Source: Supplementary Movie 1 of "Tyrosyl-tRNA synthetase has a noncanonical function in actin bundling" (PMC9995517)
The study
YARS1 is an enzyme that loads tyrosine onto tRNA. Dominant mutations in it, such as E196K, cause Charcot-Marie-Tooth peripheral neuropathy. The authors look for what the mutant protein does beyond tRNA loading, using flies, cells and purified proteins.

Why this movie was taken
It is a test with purified proteins, no cells. Rabbit muscle actin (10% labelled with Oregon Green, shown in white) was grown into filaments not anchored to the glass. Free actin monomers were then washed out and buffer alone or recombinant human YARS1 was flowed in (time 0). Imaging is by TIRF microscopy, which shows only what lies close to the coverslip. Six panels, all labelled 2 µM actin. Top row, left to right: actin alone, with 0.5 µM wild-type YARS1, with 0.5 µM YARS1 E196K. Bottom row: actin alone, with 2 µM wild-type, with 2 µM E196K. One frame every 10 s; the printed clock runs from 0 to 900 s. Scale bars 20 µm.

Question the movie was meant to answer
Does YARS1 affect the arrangement of actin filaments over time, and does this depend on its concentration or on the E196K mutation?

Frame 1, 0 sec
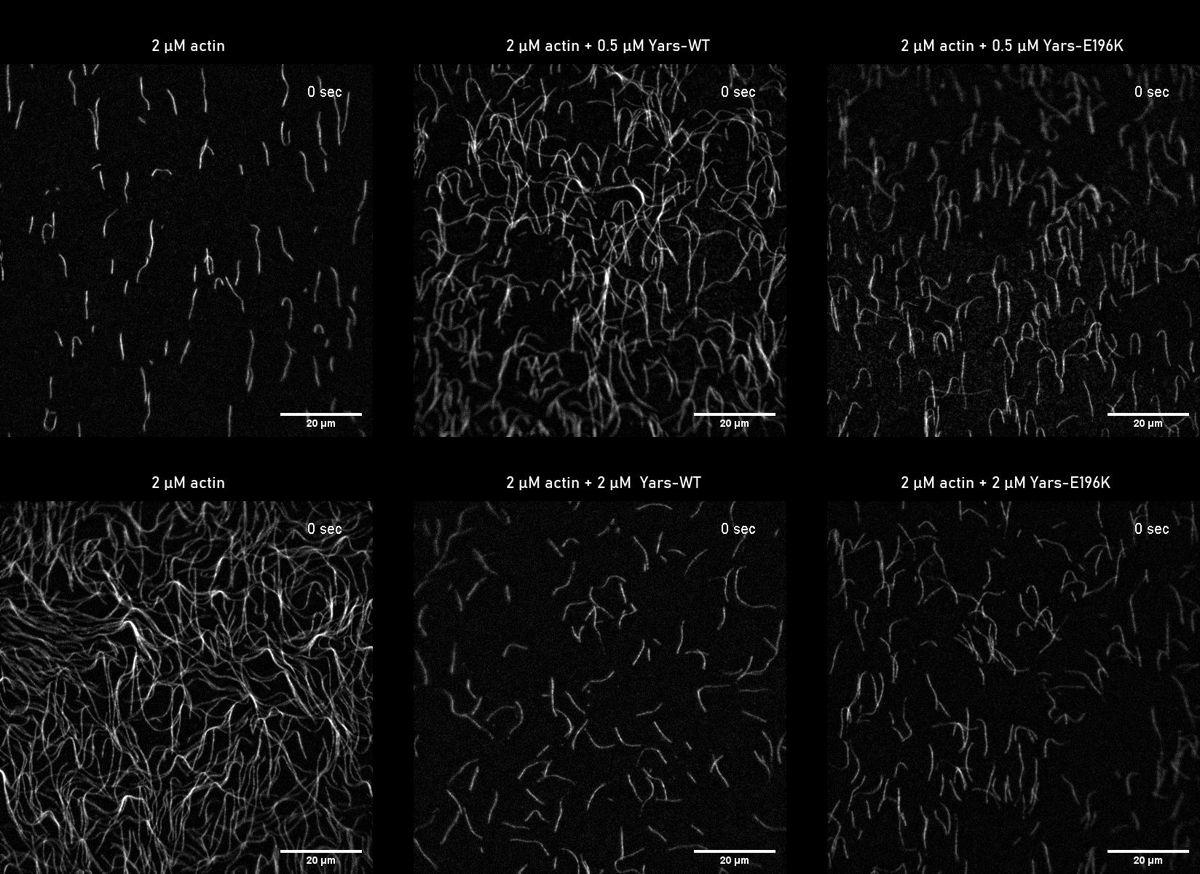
The system is a set of purified actin filaments, helical polymers a few nanometres thick that here lie close to the coverslip without being anchored to it, so they can bend, drift and meet. With free monomer washed out, the filaments have little to grow from and, as known from other work, should lose subunits slowly from their ends. Actin filaments repel one another through their negative charge, so lasting side-by-side alignment usually needs a crosslinker with two actin-binding sites, or crowding that pushes them together. YARS1 is known to work as a dimer, which could in principle supply two such sites if it binds actin at all; the experiment tests this, and whether dose or E196K matters.

At time 0 the filaments are mostly separate, thin, evenly faint and gently curved, including those facing 2 µM wild-type YARS1. The many hairpins sharing one orientation, especially with 0.5 µM E196K, were probably bent by the incoming flow. Brighter stretches in the dense networks are probably filaments crossing or lying together by chance, since they also occur in actin alone. Starting density differs greatly: the lower actin-alone field is crowded, while both 2 µM YARS1 fields are sparse. Crowding alone favours encounters, so each field is best judged against its own start.

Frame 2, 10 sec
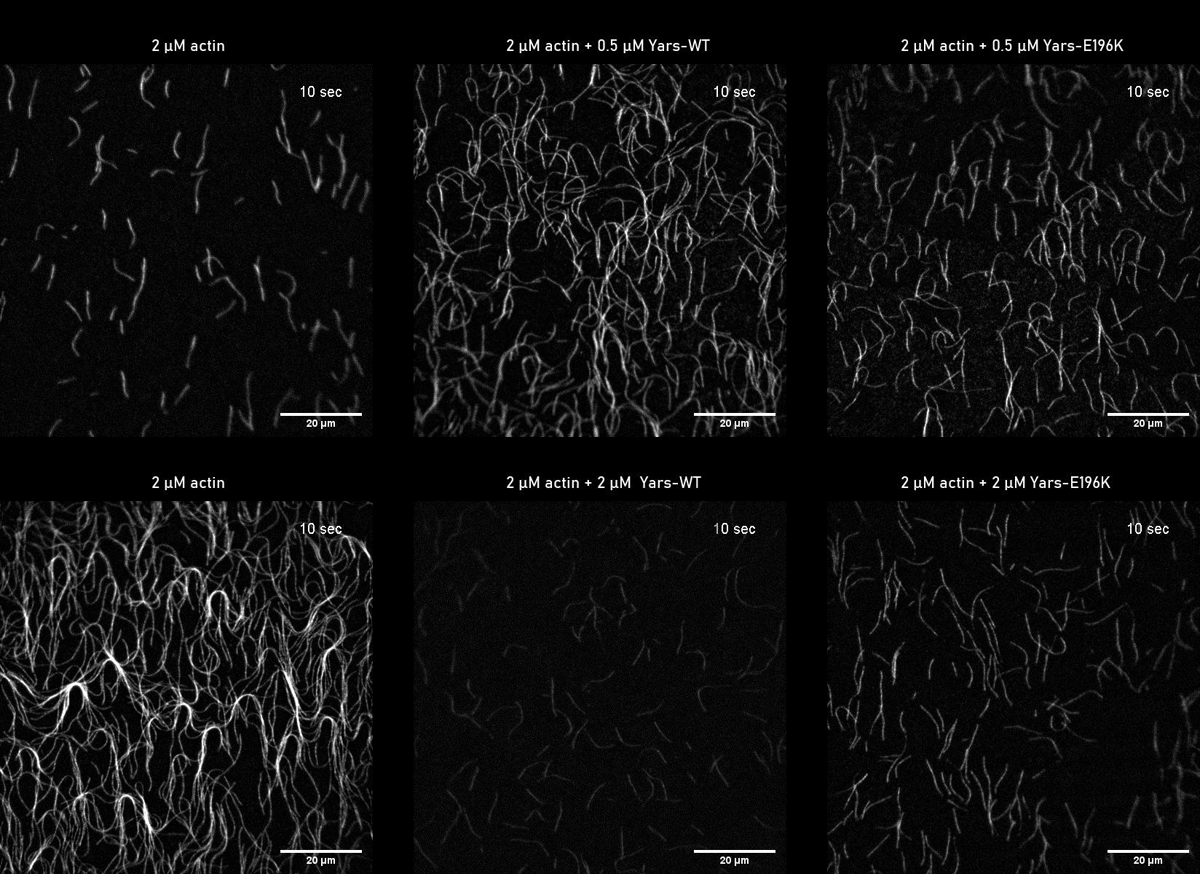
Flow, rather than YARS1, probably dominates these first 10 s. In the crowded actin-alone field, the looping filaments have been swept into hairpins with their legs trailing the same way, and several have gathered into bright arches with no YARS1 present. Filaments probably snag on one another or stick briefly to the glass, and drag then folds them around those points and lays them side by side. So the bright stretches I put down to chance overlap are probably partly made by flow, and only alignment that outlasts it would point to a crosslinker.

Filaments in the sparse actin-alone field, with 0.5 µM of either protein, and with 2 µM E196K also shift and bend, so their positions at 10 s resemble those at 0 s only loosely, but they remain mostly separate and thin. The 2 µM wild-type field cannot be read at this moment: it shows the filaments of 0 s, unmoved but at about a third of their brightness, most simply because this panel blends neighbouring exposures. That faded copy is evidence neither for firm attachment to the glass nor for depolymerisation. No bundling attributable to YARS1 is visible yet.

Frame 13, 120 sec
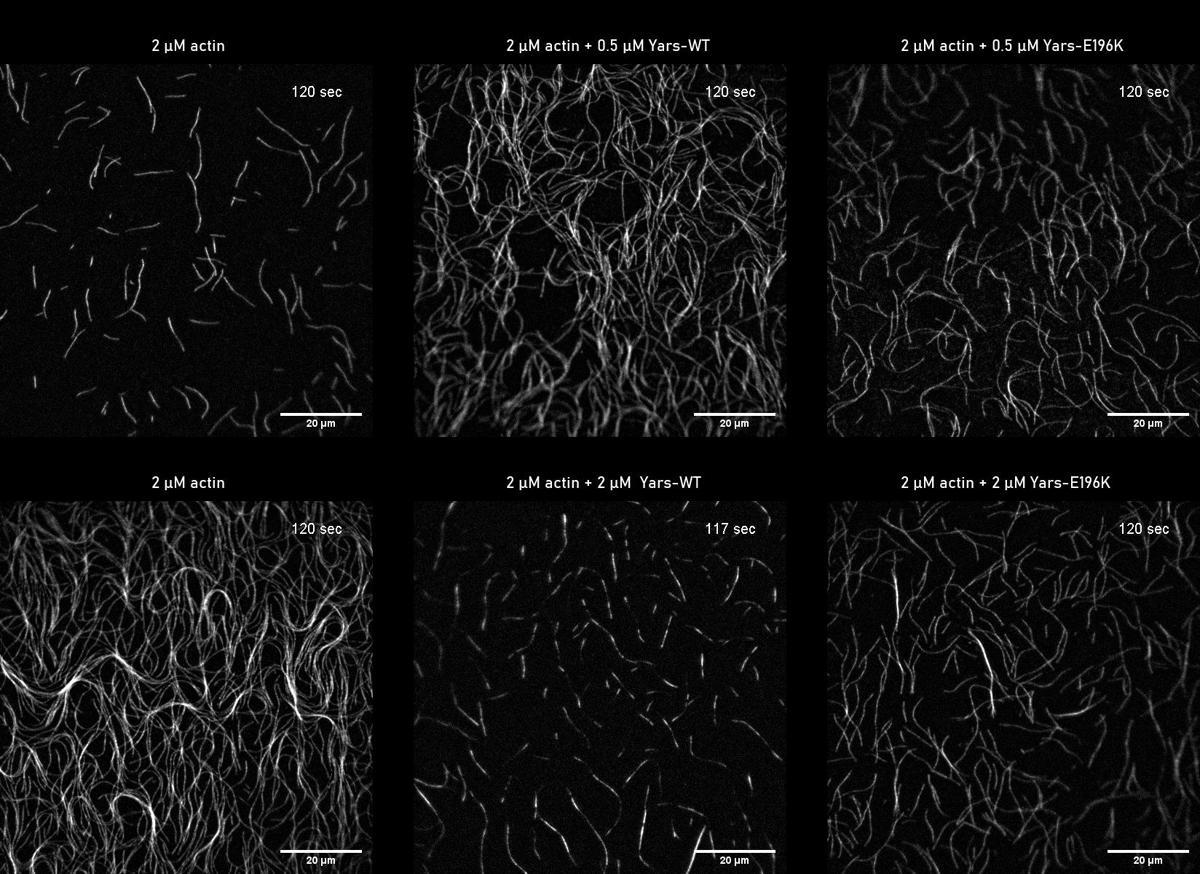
YARS1 at 2 µM now seems to be drawing filaments together. With wild-type, every filament seen at 0 s has left its place by 20 s, probably swept off by flow or out of TIRF reach, and little actin is visible. New actin then comes into view at other positions, first as faint short pieces and from about a minute on as short, bright, tapered stretches, often lined up like dashes along one curve, with a few longer bright strands. The dashes are probably parts of longer filaments or early bundles that touch the thin illuminated layer only here and there, so brightness alone does not yet prove crosslinking in this field. With 2 µM E196K, filaments accumulate, nearly doubling their visible length since 0 s, and two straight, bright strands form among many thin single ones; bundled filaments resist bending, so the straightness fits bundling.

With 0.5 µM of either protein, filaments intermingle but no comparable bundles stand out. In crowded actin alone, many flow-made hairpins open and spread out as drag eases, although some bright, wavy strands persist, so lasting brightness alone does not prove crosslinking. The slow subunit loss I expected is not evident: the visible filament length in sparse actin alone grows by about a third, from residual monomer, end-joining or arrivals from solution.

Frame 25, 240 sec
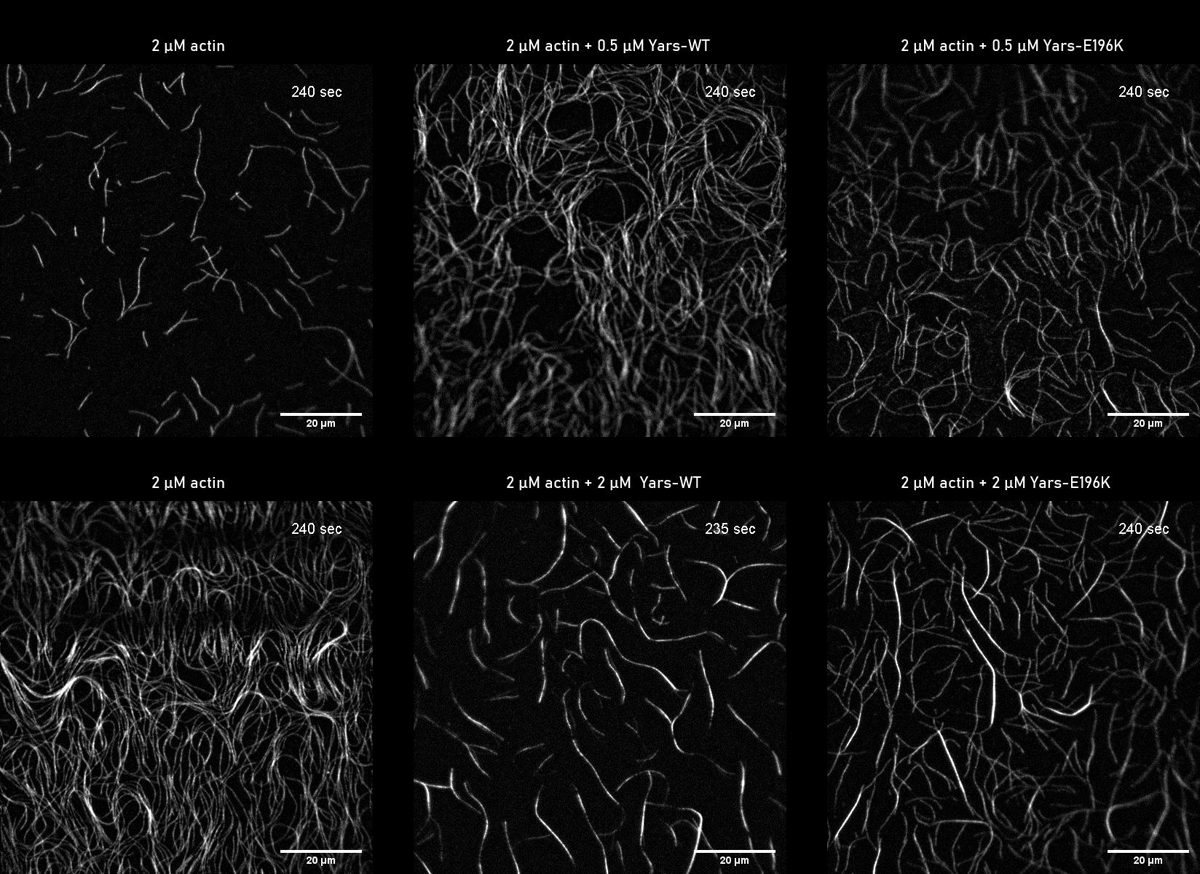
YARS1 at 2 µM, wild-type or E196K, is now assembling filaments into a growing set of bundles. With wild-type, the short bright pieces are progressively replaced by fewer, longer, smooth strands, some meeting at Y-shaped junctions, as expected if filaments overlap, zip together and are held by crosslinks while their free ends splay. Many dashes merge into one continuous strand, so these strands probably also settle fully into TIRF range.

With E196K, the two early bundles persist and lengthen, one ending in a fork, and new ones appear among many single filaments, which are still accumulating. The mutation therefore does not abolish bundling, though unequal starting densities prevent ranking the proteins.

At 0.5 µM, E196K shows a few brighter strands, which are only tentative bundles, and wild-type shows none clearly. Sparse actin alone stays unbundled. In the crowded control, bands of dimming and brightening sweep the field and reverse within about 20 s, recurring about every 90 s (near 50, 140 and 230 s); such regularity suggests the instrument or focus, not crosslinking.

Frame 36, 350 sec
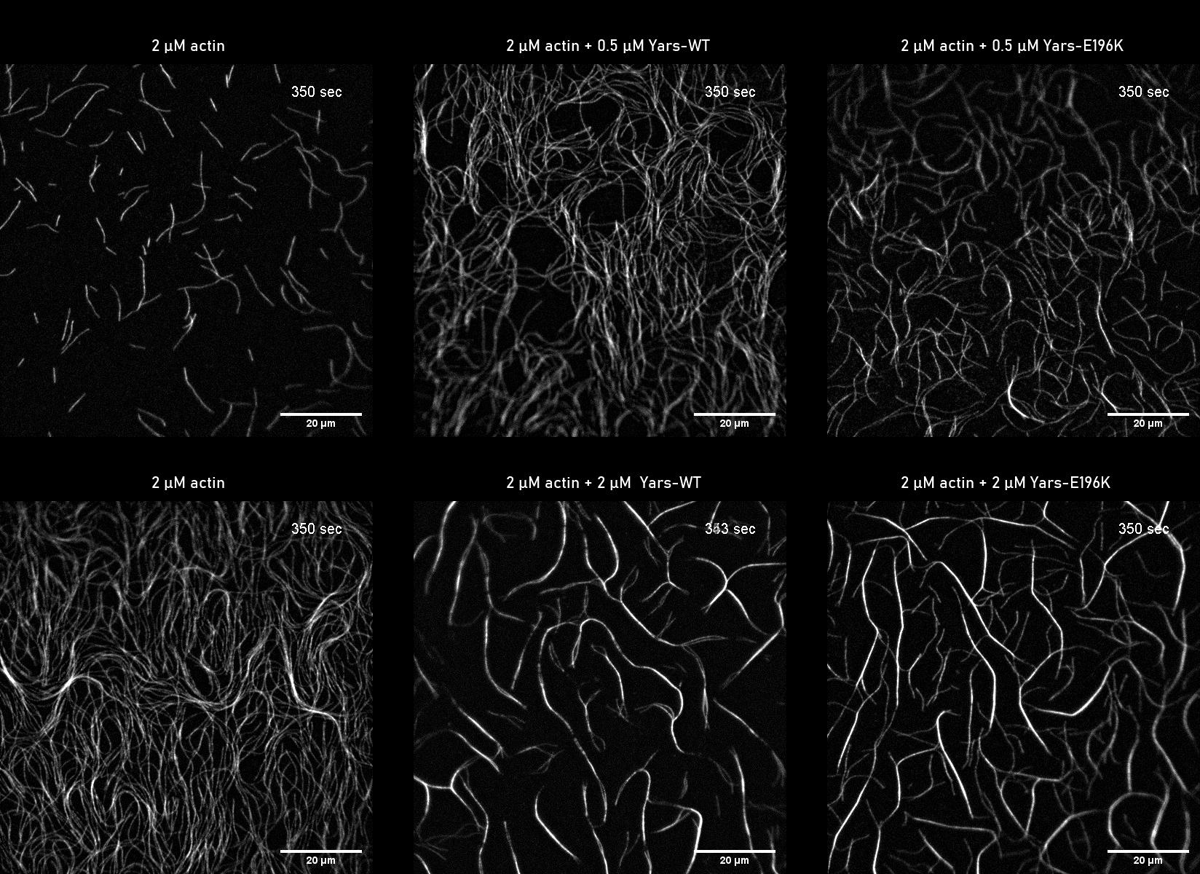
At 2 µM, both YARS1 proteins are now consolidating bundles into branched, connected networks. E196K changes most: bright strands multiply and extend over about 100 s while the thin single filaments between them become sparser, so existing bundles are probably recruiting loose neighbours. Many remaining short filaments meet bundle sides at an angle, like side branches, probably caught at one point and not yet zipped parallel. With wild-type, separate strands link into long, winding ones with frayed ends, around junctions that stay in place. Bundles largely hold position while sparse actin-alone filaments keep shifting and stay single, as expected if crosslinking makes them stiff, heavy and mutually tethered.

At 0.5 µM, two E196K strands have lasted the whole interval, strengthening the case for weak bundling, whereas wild-type filaments mainly align side by side around gaps. Crowded actin alone also keeps a few bright strands, so neither result is decisive. Its dark band returns near 330 s and is gone by 350 s, again reversible and unlike the steady growth at 2 µM.

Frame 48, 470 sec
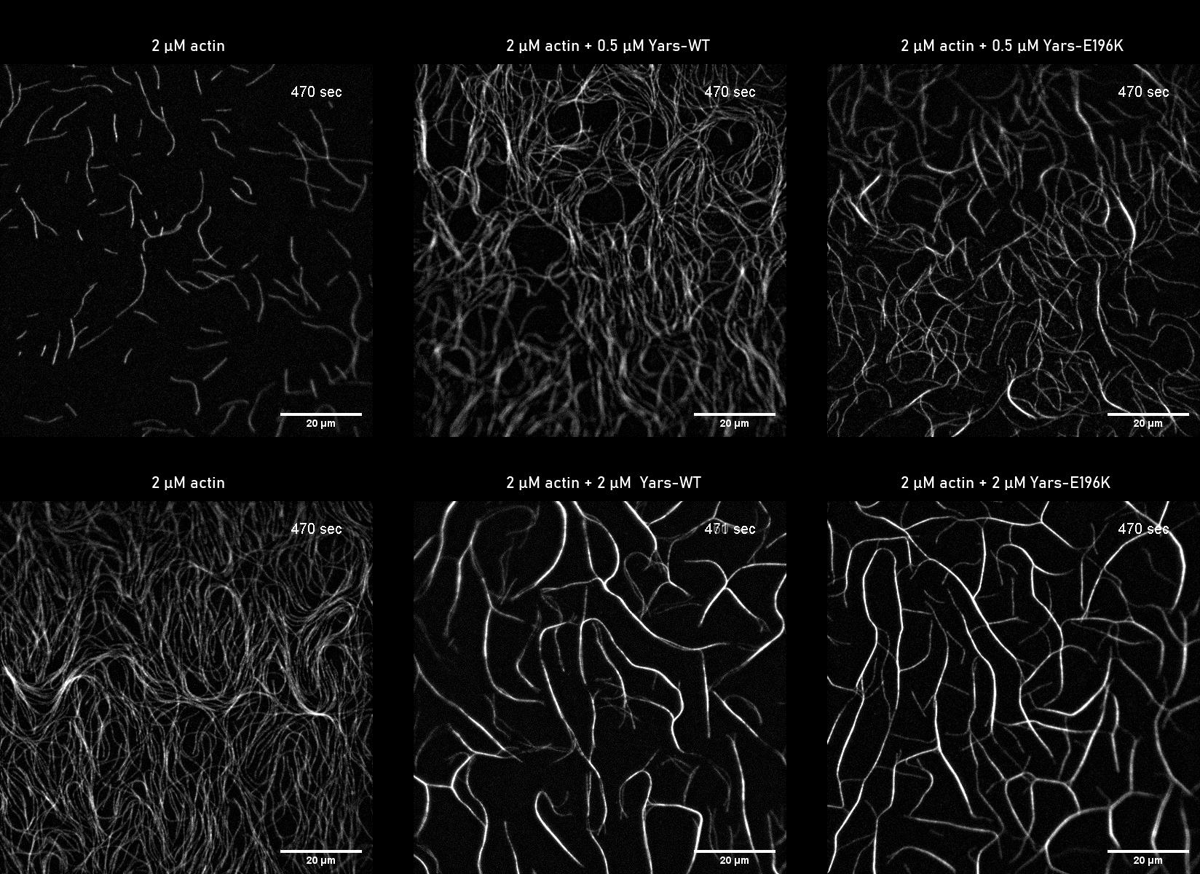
YARS1 at 2 µM is shifting from starting new bundles to reinforcing a connected network. With E196K, loose filaments between bundles keep thinning out while side branches brighten and link up. Neighbouring strands now join through smooth arches and polygonal meshes, probably because branches caught at one point zip along their neighbours. Wild-type bundles mostly hold their places and thicken or extend, but tufts of splayed filaments persist between them, so zipping is incomplete, perhaps where filaments are pinned at several points.

At 0.5 µM, E196K makes a stronger case for bundling: the earlier strands persist, and two more brighten steadily among still-single filaments. Too few YARS1 crosslinks probably form to capture most filaments. Wild-type at this dose remains an interwoven mesh around lasting gaps, with only a few bright stretches, although one strand at the field's edge stays bright throughout.

In crowded actin alone, by contrast, one bright strand loosens along its length into separate filaments, keeping only a compact pinch where they converge, and the wavy ones fan out, as expected without a crosslinker. Sparse actin-alone filaments stay single and mobile.

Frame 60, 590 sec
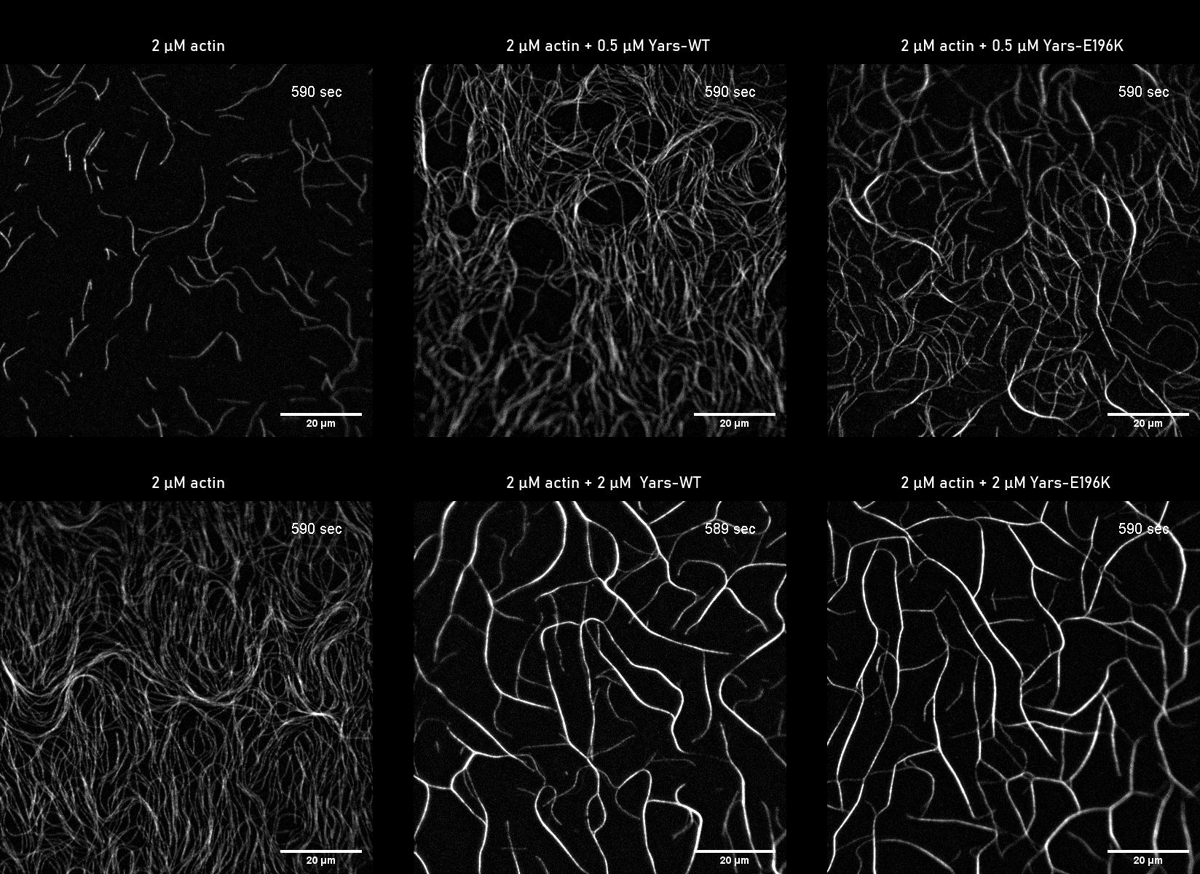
YARS1 at 2 µM now holds most filaments in settled networks, and remodelling has slowed, most clearly with E196K. Its main bundles and junctions barely move over these two minutes while the remaining loose filaments thin out further, so the supply of free filaments is probably running low and the crosslinked mesh resists rearrangement. Wild-type is still building: the splayed tufts largely give way to smoother strands, and new strands and links fill spaces between bundles. Filaments pinned at several points can therefore still zip, only more slowly.

At 0.5 µM, E196K bundles keep growing; one extends into a long curved strand, and a second brightens beside an older one. Wild-type filaments gather around rounder, clearer gaps with brighter rims, which suggests weak lateral attraction, though entanglement could contribute.

Crowded actin alone keeps its wavy strands and one compact convergence point, probably snagged, but these stay frayed and recruit no visible neighbours. Sparse actin-alone filaments remain single and mobile.

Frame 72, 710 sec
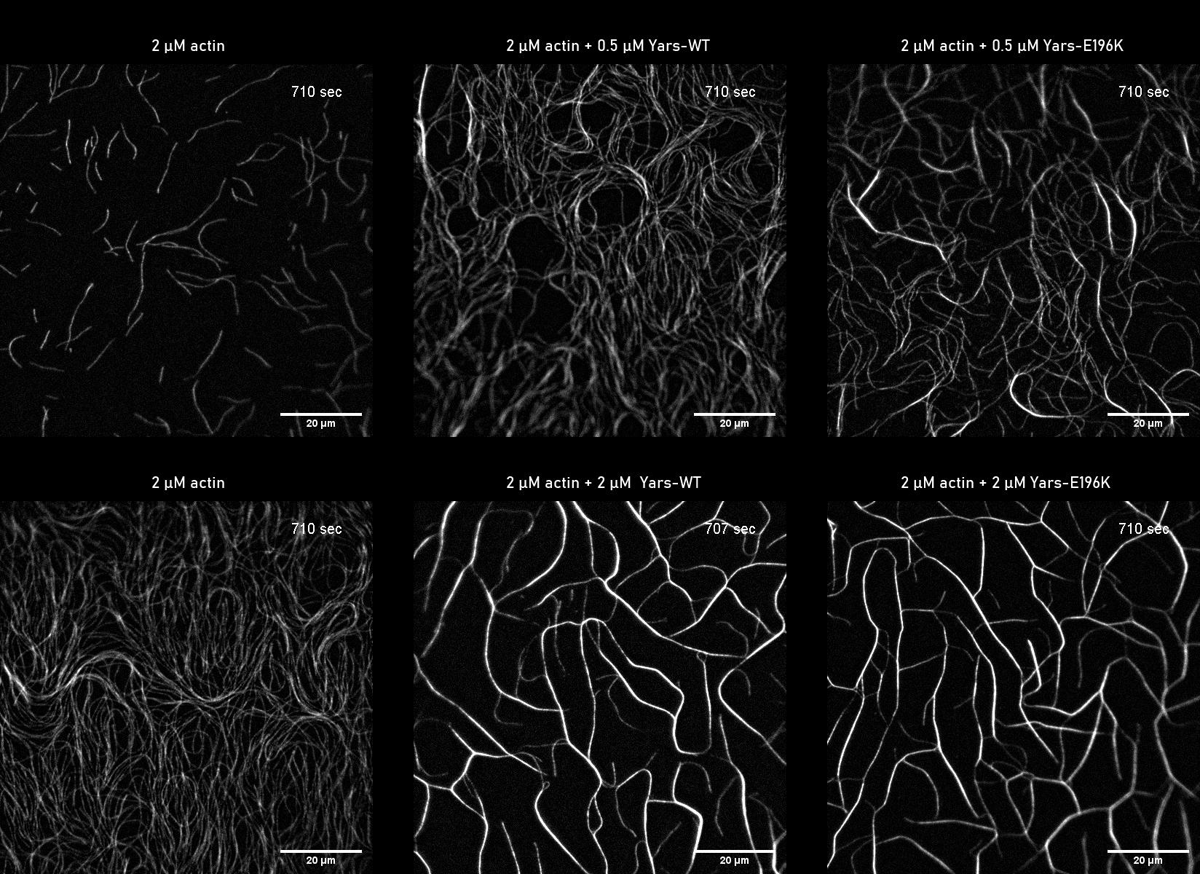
YARS1 at 2 µM, wild-type or E196K, now mainly maintains its network: most junctions and main bundles hold their places, as expected when many crosslinks share the load and few loose filaments remain. Wild-type still adds a few links between neighbouring bundles. With E196K, a small hook beside an existing branch at 670 to 690 s extends by 710 s into a bright, bent strand, its end advancing about 0.5 µm per second. Growth by adding subunits at that speed would need far more free monomer than this experiment holds (about 12 subunits per µM per second and 370 subunits per µm, PMC4375888). The strand was therefore probably already bundled in solution and is laying itself down from one attached end. Small bright pieces also appear at the field's edge from 700 s.

At 0.5 µM, the main E196K bundles persist among many single filaments, although one long strand frays along its lower part into thin filaments that stay in view, so its filaments have probably separated. Wild-type filaments gather into a brighter arc along one gap's rim, and a few strands stay bright for 100 s or more, so weak, local bundling is likely, while other bright pieces come and go.

In crowded actin alone, the compact convergence point fades by about a third but is not gone, as expected of a loosening snag. In sparse actin alone, several filaments meet at one spot but stay thin and splayed, so contact alone does not zip them together.

